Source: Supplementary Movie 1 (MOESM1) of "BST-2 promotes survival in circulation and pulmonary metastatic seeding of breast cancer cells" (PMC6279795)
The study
The authors silence the membrane protein BST-2 with shRNA in breast cancer cells and compare migration, invasion, matrix degradation, survival and metastasis with those of control cells.

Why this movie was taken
It belongs to the gelatin degradation assay, used to study invadopodia (matrix-degrading cell protrusions). Mouse 4T1 breast cancer cells were plated on a thin, cross-linked layer of green fluorescent gelatin on glass. Top panel: shCTL (scrambled shRNA control). Bottom panel: shBST-2 (BST-2 knockdown). Green is the gelatin, not the cells; no cell label is described for the live imaging. Local loss of green reports gelatin degradation. Imaging used a live-cell microscope at 20x, 37 °C and 5% CO2. The methods list z-stacks at 1, 3, 5, 21, 23 and 25 h after plating; which of these are in the movie is not stated, and no clock is legible. The file has about 5 distinct images, each held for many frames. Each panel has a scale bar, probably 100 µm (the length given for the related figure). Black side strips are borders.

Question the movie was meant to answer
Does the gelatin layer change over time under each cell type, and do the two panels differ?

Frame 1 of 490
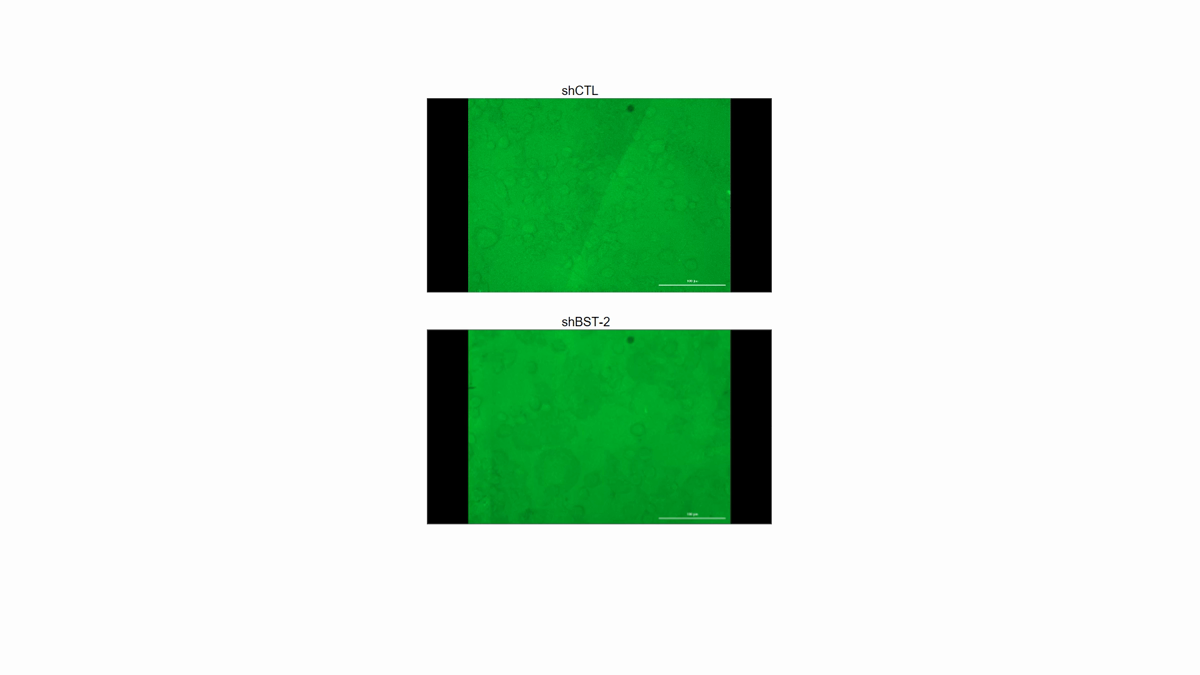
The 4T1 breast cancer cells sit on a thin, cross-linked film of fluorescent gelatin that stands in for the collagen-rich matrix a tumour cell must breach. In invasive cells generally, actin-driven invadopodia push from the underside into the matrix and concentrate proteases there, notably membrane-anchored MT1-MMP and secreted MMP2 and MMP9. Cut gelatin releases its fluorophore, so digestion should appear as dark holes beneath or behind cells. BST-2 (tetherin) spans the membrane near its N-terminus, carries a C-terminal GPI anchor and can link neighbouring membranes. The experiment asks whether silencing it changes this digestion.

At this first image, probably an early time after plating, the gelatin is largely continuous in both panels, with no sharp-edged holes. Faint round to oval outlines, roughly 10–25 µm if the bar is 100 µm, are probably unlabelled cells that shade or refract the gelatin signal; they are more numerous in shCTL. The straight step across the shCTL film looks like a fold or thickness change from coating, since cells would not cut so straight an edge. The broad, soft dim patches under shBST-2 could be uneven gelatin, out-of-focus cells or shallow digestion. The dark dot at the same place in both panels is an optical artefact, not degradation. Both films therefore serve as an imperfect baseline.

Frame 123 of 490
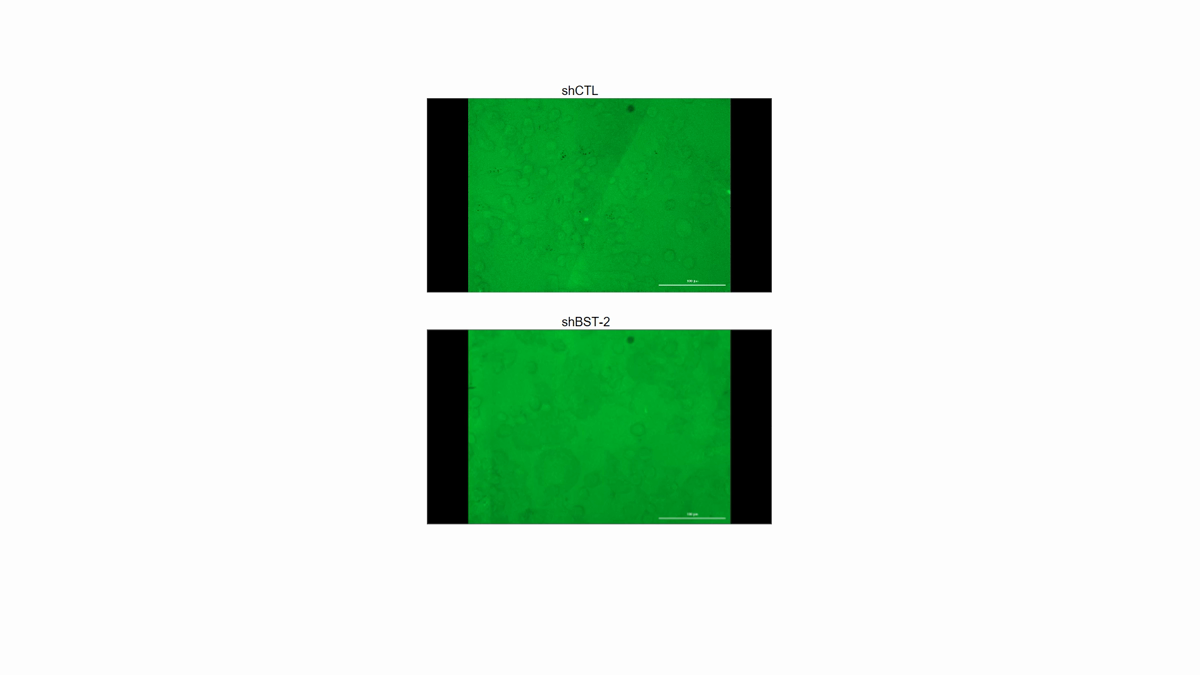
The control cells have probably begun digesting the gelatin at discrete points. At frame 62 the shCTL film first shows a tight group of about three dark dots, under 10 µm across, and a lone faint speck inside a spindle-shaped outline that is probably a cell. By frame 123 both sites have stayed in place and gained dots, the deepest dot going from about a quarter to nearly half below the surrounding gelatin, and several new groups have opened, each roughly 5–20 µm across and so no larger than one cell's footprint. Clusters that grow where they started fit several invadopodia under one cell, each cutting where membrane-anchored MT1-MMP and secreted gelatinases are concentrated; freely diffusing protease would more likely thin the film broadly. In other work, 4T1 cells on gelatin have Tks5- and actin-rich puncta over such holes (PMC9343607). Without such a marker here, dark granules remain possible, but granules carried by moving cells should not stay and deepen. Dark dots still cover only about 0.2% of the film. The cell outlines have rearranged, so the cells have moved or changed shape, while the straight step stays put, supporting a coating defect.

The shBST-2 panel still holds its first image, down to every cell outline, so it says nothing yet about BST-2 loss.

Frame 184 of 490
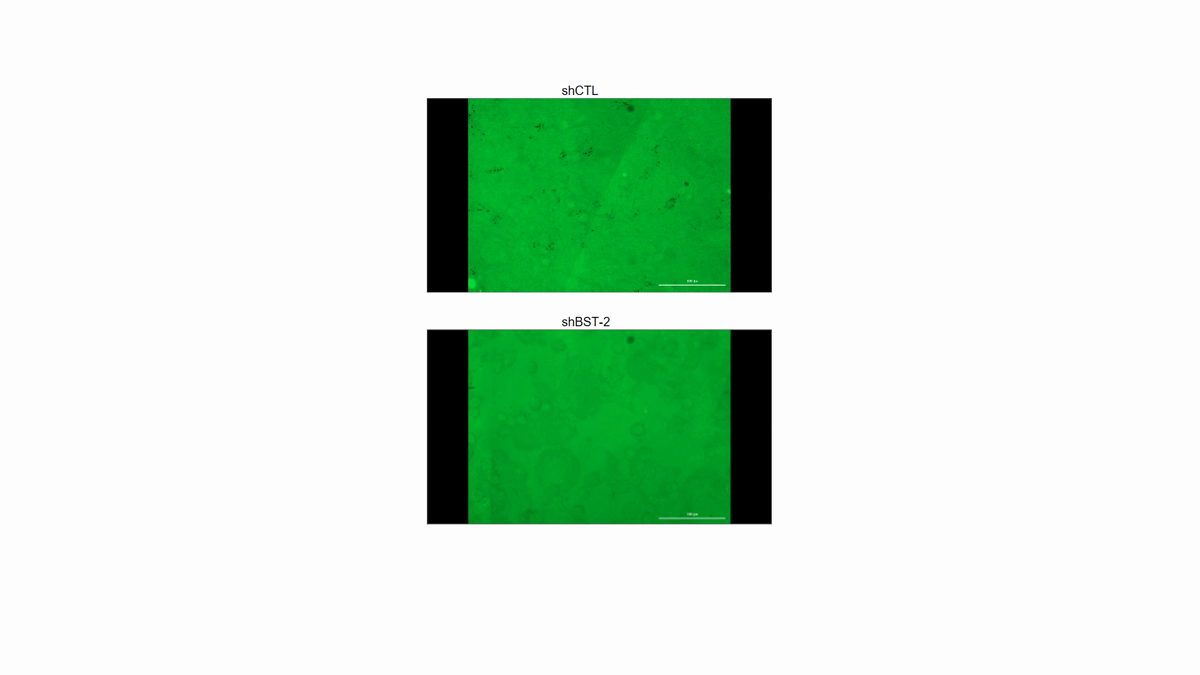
The control cells have cut the gelatin at many more sites and deepened the earlier ones. In shCTL, several dot groups from the previous image remain in place and are now darker and fuller, while new clusters have appeared across the film, including on the far side of the straight step. Digested cross-linked gelatin is not replaced, so holes should persist and accumulate like this, whereas granules carried by moving cells would shift. This strengthens the degradation reading. The gelatin between clusters stays largely intact, which fits proteases held at invadopodia. The dots record cumulative digestion, so some of these invadopodia may already have retracted.

Most of the rounded control-cell outlines have faded, probably because the cells spread and flattened, though a focus shift toward the film could also sharpen the holes and hide cells.

The shBST-2 panel is again unchanged, down to its cell outlines, so it probably still shows the same image and says nothing yet about knockdown.

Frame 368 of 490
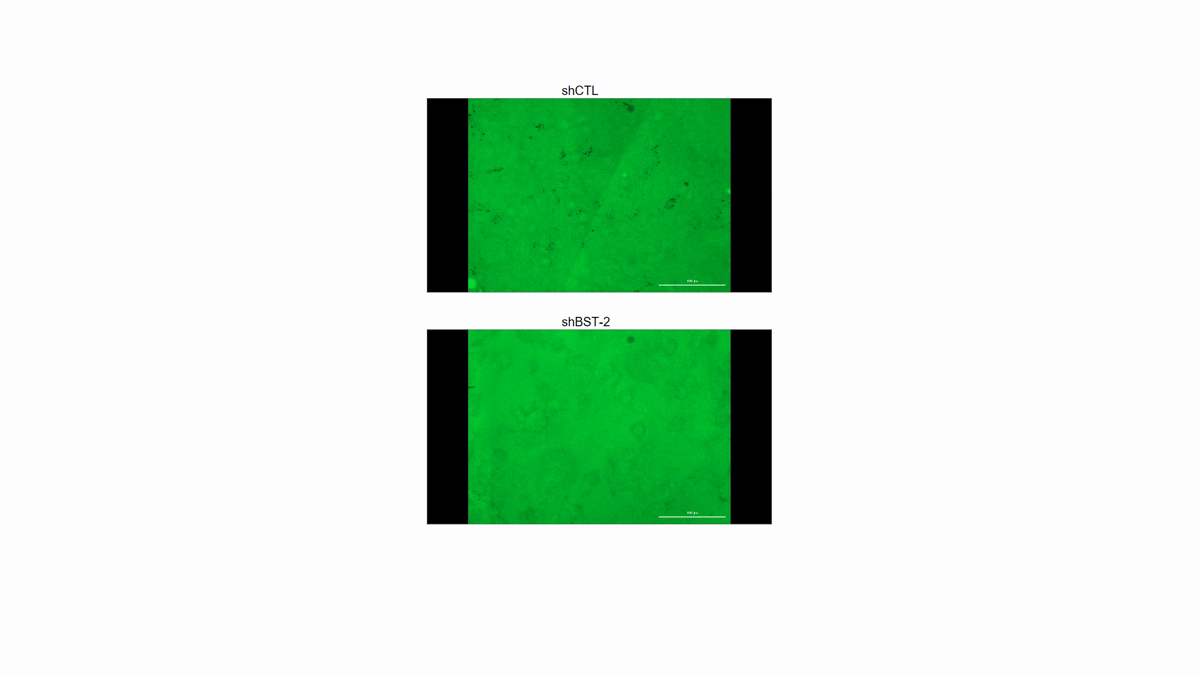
The BST-2-knockdown cells have rearranged and have probably begun to cut the gelatin, but at only two or three places. The shBST-2 panel advances three times in this stretch. At frame 246 the cells and film look almost as before. At frame 307 the outlines shift and two small dark marks appear near the edge of the field. At frame 368 both marks are in the same places and darker, about 15–20% below the surrounding gelatin, and a third has appeared. Marks that persist and deepen while cells rearrange behave like the control holes, so digestion is the likelier reading; some lie against cell borders, so shading by a cell edge remains possible. The rest of the film has no clear hole clusters.

Many rounded outlines have lost definition, and by frame 368 a row of small round ones has given way to an irregular, lobed outline, as expected of cells spreading, crawling or joining. One of the large dim patches fades from frame 307 while others keep their shape. Digested cross-linked gelatin does not heal, so the fading patch was probably out-of-focus material rather than shallow digestion. The overall brightening by about 10% is probably exposure or focus, since digestion cannot add fluorophore.

The control panel holds the same image throughout, so it says nothing about whether digestion there continues or slows.

So far the knockdown cells have made far fewer holes than the last control image shows. This fits fewer or less proteolytic invadopodia after BST-2 loss, perhaps through weaker adhesion or protease delivery, but neither is measured here. Differences in timing, film thickness, focus or cell number could also contribute.

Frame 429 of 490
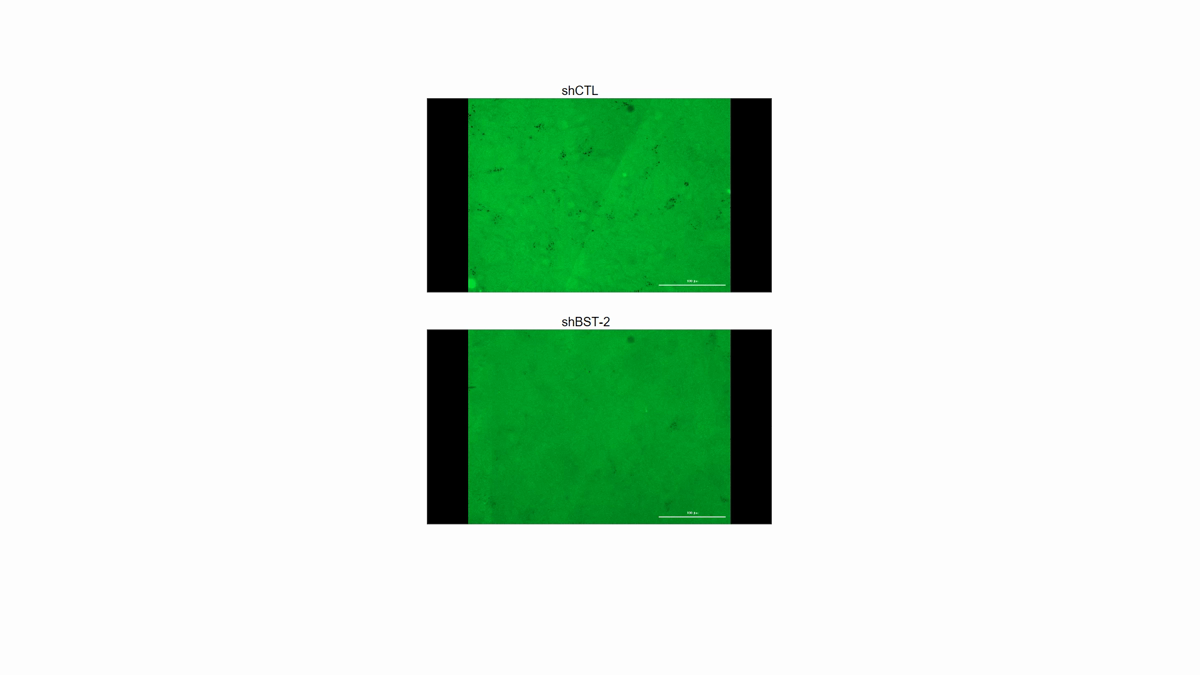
The BST-2-knockdown cells have probably digested the gelatin too, but at few sites and weakly. The shBST-2 film now shows about five clear clusters of dark dots, each roughly 7–10 µm across, plus scattered faint specks. The marks first seen near the edge of the field stay in place, as holes should, and new clusters join them. The clearest new one opened inside an angular, cell-sized outline that had occupied the same spot in every earlier image, so it was probably cut beneath a cell that stayed put. These clusters resemble the smaller control clusters in grain and size, so BST-2 loss has probably reduced invadopodial proteolysis rather than abolished it. Clear dark dots cover about 0.25% of this film, against about 1.15% of the control film in its last image. Fewer invadopodia, shorter-lived ones or less MT1-MMP at each could all give this pattern, and debris remains possible for the faintest specks.

The lobed cell outlines have almost vanished while a fixed bright speck in the film has sharpened, which suggests focus moved down to the gelatin. Some of the newly visible holes may therefore have been present but blurred earlier. The roughly 15% even dimming across the film is more likely exposure or focus than digestion.

The control panel is still the same held image, so it says nothing about further digestion there.

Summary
Invasive cells breach matrix with invadopodia, actin-driven protrusions that generally concentrate MT1-MMP and secreted gelatinases at small contacts. Here, cut gelatin loses its fluorophore, so holes accumulate as a record of past digestion. At frame 1 both films were largely continuous. The 4T1 control cells probably opened their first visible hole cluster by frame 62. That site deepened in place and about six clear clusters were present by frame 123. By frame 184 nearly all those holes persisted, about 25 clusters were present, and clear dark dots covered roughly 1.15% of the film, up from about 0.2%, while the gelatin between them stayed mostly intact.

The BST-2-knockdown cells rearranged from frame 307, when two faint dark marks appeared. These stayed and darkened by frame 368, and by frame 429 about five small clusters covered roughly 0.25% of the film.

The panels run one after the other: four control images (new at frames 62, 123 and 184), then five knockdown images (new at 246, 307, 368 and 429). Each panel is frozen while the other advances. Biological times are unreadable; the methods cover 1–25 h after plating.

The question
The movie answers partly. The gelatin changes clearly under control cells, with discrete holes from frame 62 that become more numerous and deeper through frame 184. Under BST-2-knockdown cells it changes later in their own image series and much less, from two or three marks at frames 307–368 to about five clusters at frame 429. Comparing the last image of each, control cells have digested four to five times more area; the knockdown film ends near the level control reached in its third image. This is consistent with BST-2 supporting invadopodial degradation, and with the weaker adhesion, migration and invasion of BST-2-silenced mouse mammary carcinoma cells in other work (PMC4308845). But matched times are not shown, the panels have different numbers of images, there is one field per condition, fewer outlines appear under shBST-2 at the start, and focus changes in the last image of each panel. Less digestion per cell and the mechanism remain unproven.

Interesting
1. Control digestion is patchy: groups of holes are separated by intact film. A subset of cells may do most of the cutting, for instance those in G1, when invadopodial degradation is reported to be highest (PMC9343607), or cells may cut only where they pause. Some clusters opened inside outlines that had kept their place in earlier images, in both panels, which fits pausing. The patchiness is clear, its cause a guess. Tracking cells carrying a membrane label, a cell-cycle reporter and cortactin or Tks5 over the gelatin would separate these.

2. Some control holes form short rows. The clearest, about 20 µm long by frame 184, lies where a spindle-shaped outline was seen at frame 62; it began as one speck and gained dots along the same line over three images. Repeated cutting under one elongated cell would explain this, though several cells using the same path is possible. Confidence is moderate for the sequence and low for the cause. Live actin imaging with frequent frames would decide.

3. The knockdown film's few clusters resemble the smaller control clusters. Residual digestion could come from cells that kept some BST-2, or from a BST-2-independent route. Confidence is moderate that the persistent clusters are holes and low about their origin. BST-2 staining of digesting cells, a knockout, an shRNA-resistant rescue and MMP inhibition would test this, with degraded area normalised to cell number.

